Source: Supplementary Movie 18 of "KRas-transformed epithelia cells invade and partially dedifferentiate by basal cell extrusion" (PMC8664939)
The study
The authors use the transparent epidermis of zebrafish embryos as a model of a simple epithelium. They express oncogenic KRasV12 with EGFP in a mosaic of cells of the outer layer (periderm), using the krt4 promoter, and follow these cells live by fluorescence microscopy.

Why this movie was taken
It is one of several close-up time-lapses following individual EGFP-KRasV12 cells within the epidermis. Green is most likely EGFP linked to KRasV12; in the directly tethered form it marks the apical membrane. Red is probably the periderm Lifeact-mCherry reporter, which labels actin, but the caption does not name the line. The exact construct, embryo age, body region and whether p53 was also knocked down are not given. Single panel, with a clock most likely in hours:minutes, from 00:00 to 03:15; 14 frames, so about 15 min apart if evenly spaced. No scale bar is visible in the frames seen.

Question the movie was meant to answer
What happens over time to the shape, position and fluorescence of individual KRasV12-expressing cells in the epidermis?

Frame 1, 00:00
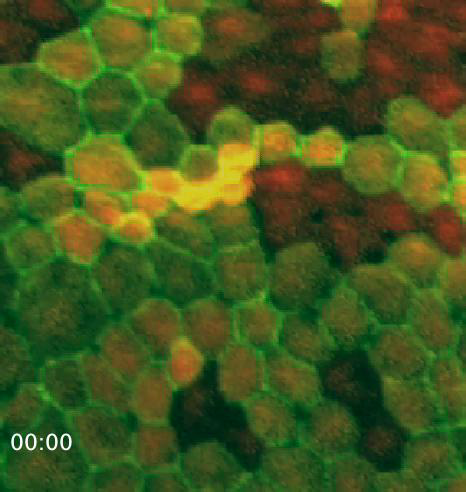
The periderm, the outermost layer of the embryo's skin, is a single sheet of flat cells joined edge to edge by junctions and cortical actin, which together seal the surface and balance tension between neighbours. Here the krt4 promoter drives EGFP-KRasV12 in a mosaic. This Ras is locked in its active, GTP-bound state, so it signals continuously and can alter growth, adhesion and actomyosin contractility. In other epithelia, isolated Ras-transformed cells are often squeezed out of the layer by normal neighbours; the movie asks what individual KRasV12 cells do.

At the start, KRasV12 cells are the majority and still form a coherent sheet: most are broad polygons with EGFP outlining their borders, as expected of membrane-associated Ras. EGFP-negative patches, presumably non-expressing periderm, lie between them and show mainly the probable Lifeact signal, diffuse rather than as crisp cortical lines.

The sheet is not uniform. Along one boundary with non-expressing cells runs a chain of small KRasV12 cells, intensely bright in both channels, with a few merging so that their borders are lost. These cells may have contracted their apical surface and become taller or rounder, concentrating label and actin, but higher expression or overlapping cells would look similar. One frame cannot show whether any is leaving the layer.

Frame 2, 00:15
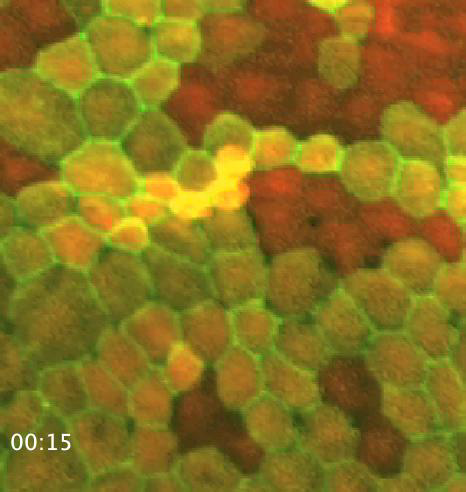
Over these first 15 minutes the epidermis holds its arrangement: KRasV12 cells keep the same neighbours and nearly the same outlines, and the whole sheet shifts together by only a fraction of a cell. No cell visibly divides, leaves the layer or opens a gap, so junctions are holding despite continuous Ras signalling.

The small, bright KRasV12 cells along the boundary stay compact and in place. Their state therefore outlasts a brief contraction pulse, although stable high expression or overlap would look the same.

The probable Lifeact signal rises across every cell type at once, including the darkest patches, which points to a change in exposure or display scaling rather than new actin assembly. It does make the EGFP-negative patches look more clearly occupied by cells, supporting the reading that they are non-expressing epidermis rather than holes.

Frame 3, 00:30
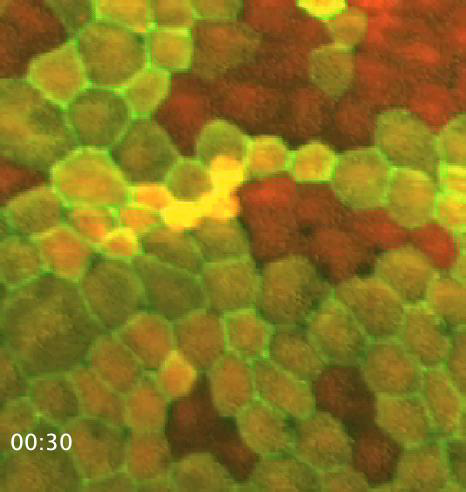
The epidermis is still in mechanical balance. The whole sheet drifts together again, by a fraction of a cell, while KRasV12 cells and EGFP-negative cells keep their neighbours and nearly the same outlines. This looks like movement of the embryo or stage rather than cell migration. No cell visibly divides or leaves the layer, so continuous Ras signalling is not producing rapid junction loss on this half-hour scale.

The compact, bright KRasV12 cells also persist. The brightest cluster covers about the same area, and the internal borders still visible at 00:15 look fainter now. The display is near saturation there, so this is not evidence of fusion, and the lost borders I described at the start may have the same cause.

Only one end of this cluster touches EGFP-negative cells; most of its neighbours are broader KRasV12 cells. If these cells are being compressed, normal neighbours are therefore probably not the only source of pressure.

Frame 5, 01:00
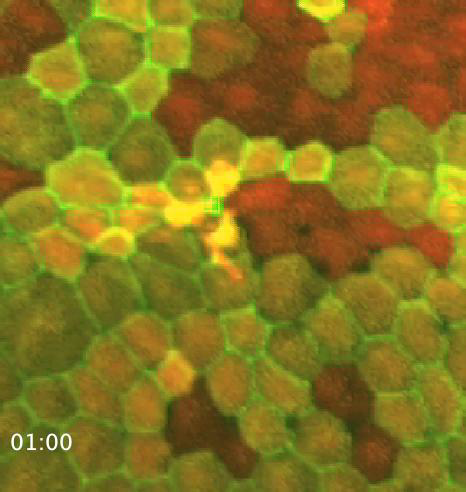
A KRasV12 cell in the bright cluster abruptly loses its place in the epidermis. The cluster is still intact at 00:45, but by 01:00 its part beside the EGFP-negative cells has broken up. A bright, compact body and a tapering, actin-reporter-rich tail now overlap the neighbouring broad KRasV12 cells, so the cluster was not one fused mass. A small EGFP-rich patch, poorer in the probable Lifeact signal, stays at the break where the neighbours meet; its stippling is compression, but the EGFP is real. It could be apical membrane left at a closing junction.

After 45 minutes of little change, the cell is probably being extruded. In a companion movie of this study (Movie 16), a bright ring at cell borders closes to a point in about 10 minutes, so 15-minute sampling could miss the whole closure. Rupture or death could also leave such pieces, and depth is not visible, so the body may lie above or below its neighbours.

The sheet stays in register and no large hole opens. The nearest EGFP-negative cell pushes its tip about a fifth of a cell width toward the vacated spot, perhaps helping to seal it. A bright spot also appears in the small round KRasV12 cell next door, possibly a fragment. The other bright cluster cells remain.

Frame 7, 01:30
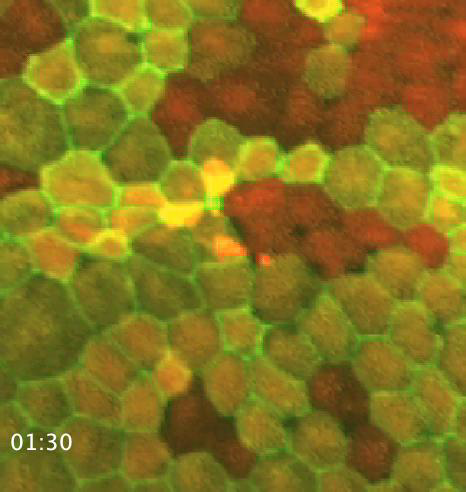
The displaced KRasV12 cell is changing its make-up, while the sheet stays closed. By 01:15 its body has moved a little farther from the cluster and its actin-reporter-rich tail has separated as a speck. By 01:30 the body is somewhat smaller but in the same place, and it has lost more than half of its EGFP above the level of the surrounding sheet, while the probable Lifeact signal holds. Its separated speck is now about half a cell width away, at the edge of the EGFP-negative cells; if it is the same speck, it moved there within 15 minutes.

Selective loss of EGFP has at least two explanations. The cell may have pinched off EGFP-bearing apical membrane, which would fit the EGFP-rich patch that persists at the break. Or the fragment may be acidified in a phagocyte, since EGFP is quenched at higher pH than red proteins such as mRFP (PMC4207750). A live extruded body and a dying one therefore remain equally possible, and no engulfing cell is identifiable.

Dim KRasV12 epidermis shows between the break and the body, with no gap. The EGFP-negative cell's tip holds its advanced position without moving farther. The other two bright cluster cells remain in place.

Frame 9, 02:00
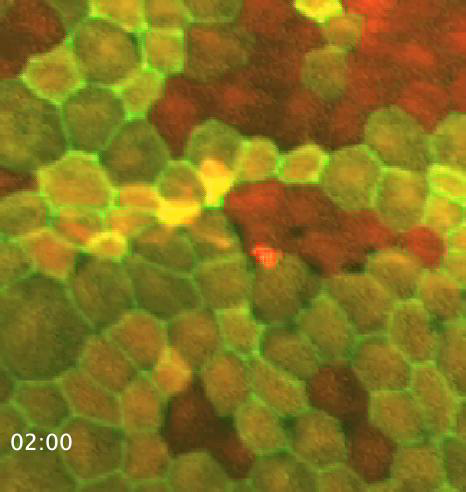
The displaced KRasV12 material gathers into one compact body, and the epidermis settles back into balance. Most of this happens by 01:45, when the remnant beside the former cluster has shrunk to a faint streak and the speck at the edge of the EGFP-negative patch has become a clump. Their combined footprint is almost unchanged from 01:30, so material probably moved from one to the other. By 02:00 the clump is rounder and no longer growing.

The clump carries strong probable Lifeact signal with almost no EGFP. This could be an extruded cell that has left its EGFP-bearing membrane behind, or debris inside a phagocyte or neighbouring cell. In a companion movie (Movie 17), similar EGFP-poor, Lifeact-bright bodies lie among the cells, so this is a recurrent outcome rather than a peculiarity of one death. Without depth or a viability marker I cannot choose.

The dim KRasV12 cell at the vacated site is now outlined, and no gap opens. The EGFP-rich patch at the break persists beside the third bright cell, whose lower end now tapers toward it; that cell is no longer round, although its area is unchanged. The other bright cluster cell still holds its shape.

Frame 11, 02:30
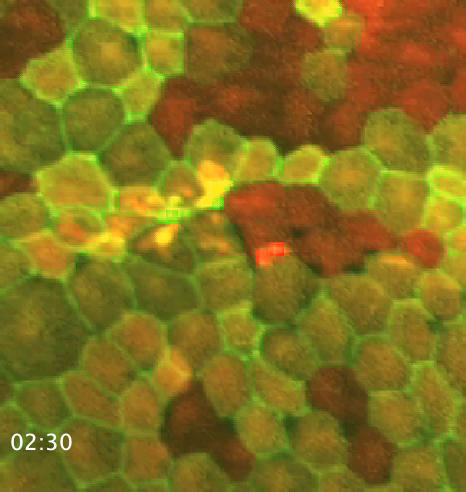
A second bright KRasV12 cell in the cluster is now being lost, this time through a visible intermediate stage. At 02:15 the compact cell has drawn into a narrow, branched shape, with arms along its neighbours' borders and a lobe overlapping the adjoining dim KRasV12 cell. By 02:30 only a small, mottled EGFP-rich patch remains where the neighbours converge, and the lobe has become a teardrop-shaped body nearly separated from it. Bright, EGFP-containing material also extends into the outline of the small round KRasV12 cell on the other side, so the contents went more than one way. This fits the cell's footprint being closed, probably by actomyosin contraction in the cell or its neighbours. Death with fragmentation could look similar, and depth is not visible.

Both losses therefore leave an EGFP-rich patch where neighbours meet. The teardrop still carries both labels, as the first cell's body did initially. The older clump stays at the border, now two-lobed and nearly EGFP-free.

No gap opens. The third bright cell stays but is elongating, with its EGFP gathered toward the tapered end. The first loss may have destabilised its neighbour after a delay of about 75 minutes, or the cells may be failing independently.

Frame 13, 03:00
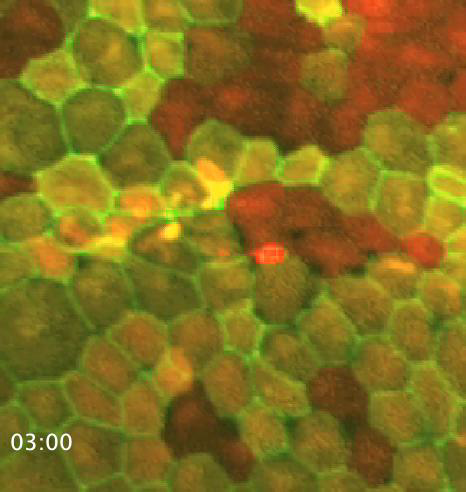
The second KRasV12 cell is finishing its exit as its neighbours close over the spot it held. The EGFP-rich patch where they converge shrinks steadily to about two thirds of its 02:30 area by 03:00, and the borders around it become clearer. This suggests that the neighbours are rebuilding junctions over a nearly closed footprint, and no gap opens.

The teardrop loses its tail and rounds into a smaller, compact body, still close to the exit point. Unlike the first cell's body, which lost much of its EGFP within about 30 minutes, it keeps both labels, so it has probably not been acidified or stripped of EGFP-bearing membrane. That does not show it is alive, and spots persisting in the small round KRasV12 cell suggest that part of the lost cell broke off.

The older, nearly EGFP-free clump goes from two-lobed back to a single mass of similar area. Shape change in place fits an extruded cell, a phagocyte or soft debris.

Other compact KRasV12 cells are also changing. The third bright cell is still elongating, wedged between broad KRasV12 cells and the EGFP-negative patch. Farther along the chain, a small cell that had a ring-like EGFP outline flattens into a narrow band, as if its exposed surface is shrinking, though it is not lost.

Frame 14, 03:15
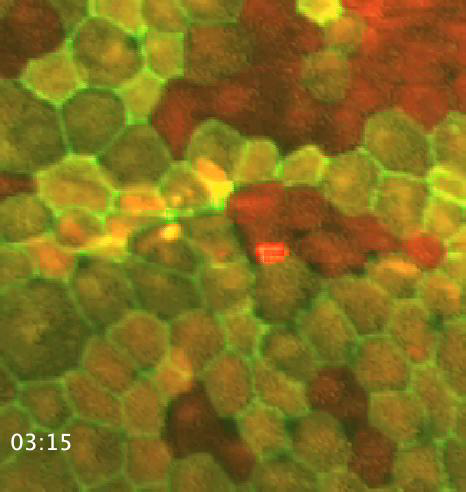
The epidermis is closed after two losses, and the second exit has nearly stalled. Its EGFP-rich patch stays where the neighbours' borders meet, about as large as at 03:00, so complete closure is not shown. It could be a last bit of the cell's apical membrane, or neighbouring membranes crowded together at a new junction. The rounded body beside it barely moves and keeps both labels 45 minutes after it first appeared as a teardrop. The older clump remains at the border, nearly EGFP-free and neither cleared nor dispersed.

The third bright cell has not left, but it has gone from round at 01:00 to about 1.7 times as long as wide. Its area has hardly changed, while EGFP fell in its blunt end and rose in the end pointing to the first break. That gradual polarisation makes one deforming cell likelier than two overlapping ones; it may be an early stage of another exit. At the far end of the same EGFP-negative patch, a crescent of probable Lifeact signal in a KRasV12 cell has brightened since about 01:45, a local actin change or material lying over the cell.

Over this movie, then, most KRasV12 cells keep their place, while two from one compact cluster are lost abruptly without a visible gap. Neither trigger nor direction of exit can be settled here.

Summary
The periderm seals the embryo's surface through junctions and cortical actin, which must hold while individual cells change or leave. Here KRasV12 cells are the majority, and most keep their shape and neighbours throughout. From 00:00 to 00:45, a compact cluster with strong EGFP and probable Lifeact signal stays intact beside EGFP-negative cells. By 01:00 one part breaks away as a body and tail, leaving a small EGFP-rich patch where the neighbours meet. The body loses much of its EGFP by 01:30, and by 01:45 most material has gathered into a nearly EGFP-free clump at the border with the EGFP-negative cells. Between 02:15 and 02:30 a second cluster cell narrows and yields a teardrop-shaped body, again leaving an EGFP-rich patch. The body rounds up by 03:00 and still carries both labels at 03:15. No gap is visible, so neighbours, including KRasV12 cells, probably keep the seal. Extrusion, with neighbours closing over the footprint, is the likeliest reading of both losses; whether the bodies are alive, dying or engulfed is open.

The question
The movie answers this partly. Most KRasV12 cells keep their polygonal shape, relative position and EGFP outlines (00:15 against 03:15). Two compact cells are lost: the body of the first loses EGFP while keeping the probable Lifeact signal (01:00 to 01:45), and the second shrinks to a small patch beside a rounded body that keeps both labels (02:15 to 03:15). A third bright cell stays but elongates from round to about 1.7 times as long as wide, with EGFP gathering at its tapered end, and another small chain cell flattens. The field-wide brightness jump is confined to the first 15 minutes; later the field only fades slightly, so the later local changes are real, although the cluster is nearly saturated. Without depth, direction of exit and viability remain unknown, and there is no control to show that KRasV12 is the cause. Oncogenic KRas is reported to drive extrusion basally in other work (PMC4337653), which this movie can neither confirm nor exclude.

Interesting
1. Both lost cells come from one cluster bordered largely by other KRasV12 cells, about 75 minutes apart, and the third elongates toward the first break. Crowding, or stress from the first loss, may matter as well as contact with normal cells. Confidence is low with two events; ablate one cluster cell and compare neighbour survival with clusters lacking KRasV12.

2. The first lost cell leaves an EGFP-rich patch at the break, and its body becomes EGFP-poor within about 30 minutes; the second also leaves a patch, but its body keeps EGFP for at least 45. Apical membrane may be pinched off in different amounts, or only the first body may be acidified. The difference is clear, its cause uncertain; test with a pH-stable membrane tag, a nuclear marker, and reporters for caspase and macrophages.

3. The small round KRasV12 cell beside both exits gains a bright spot at 01:00, with the first loss, and EGFP-containing spots at 02:30, with the second. It may take up fragments each time, meaning that transformed epidermis clears its own debris. Confidence is low, since the spots could lie above or below it; test with confocal stacks and a phagosome marker.

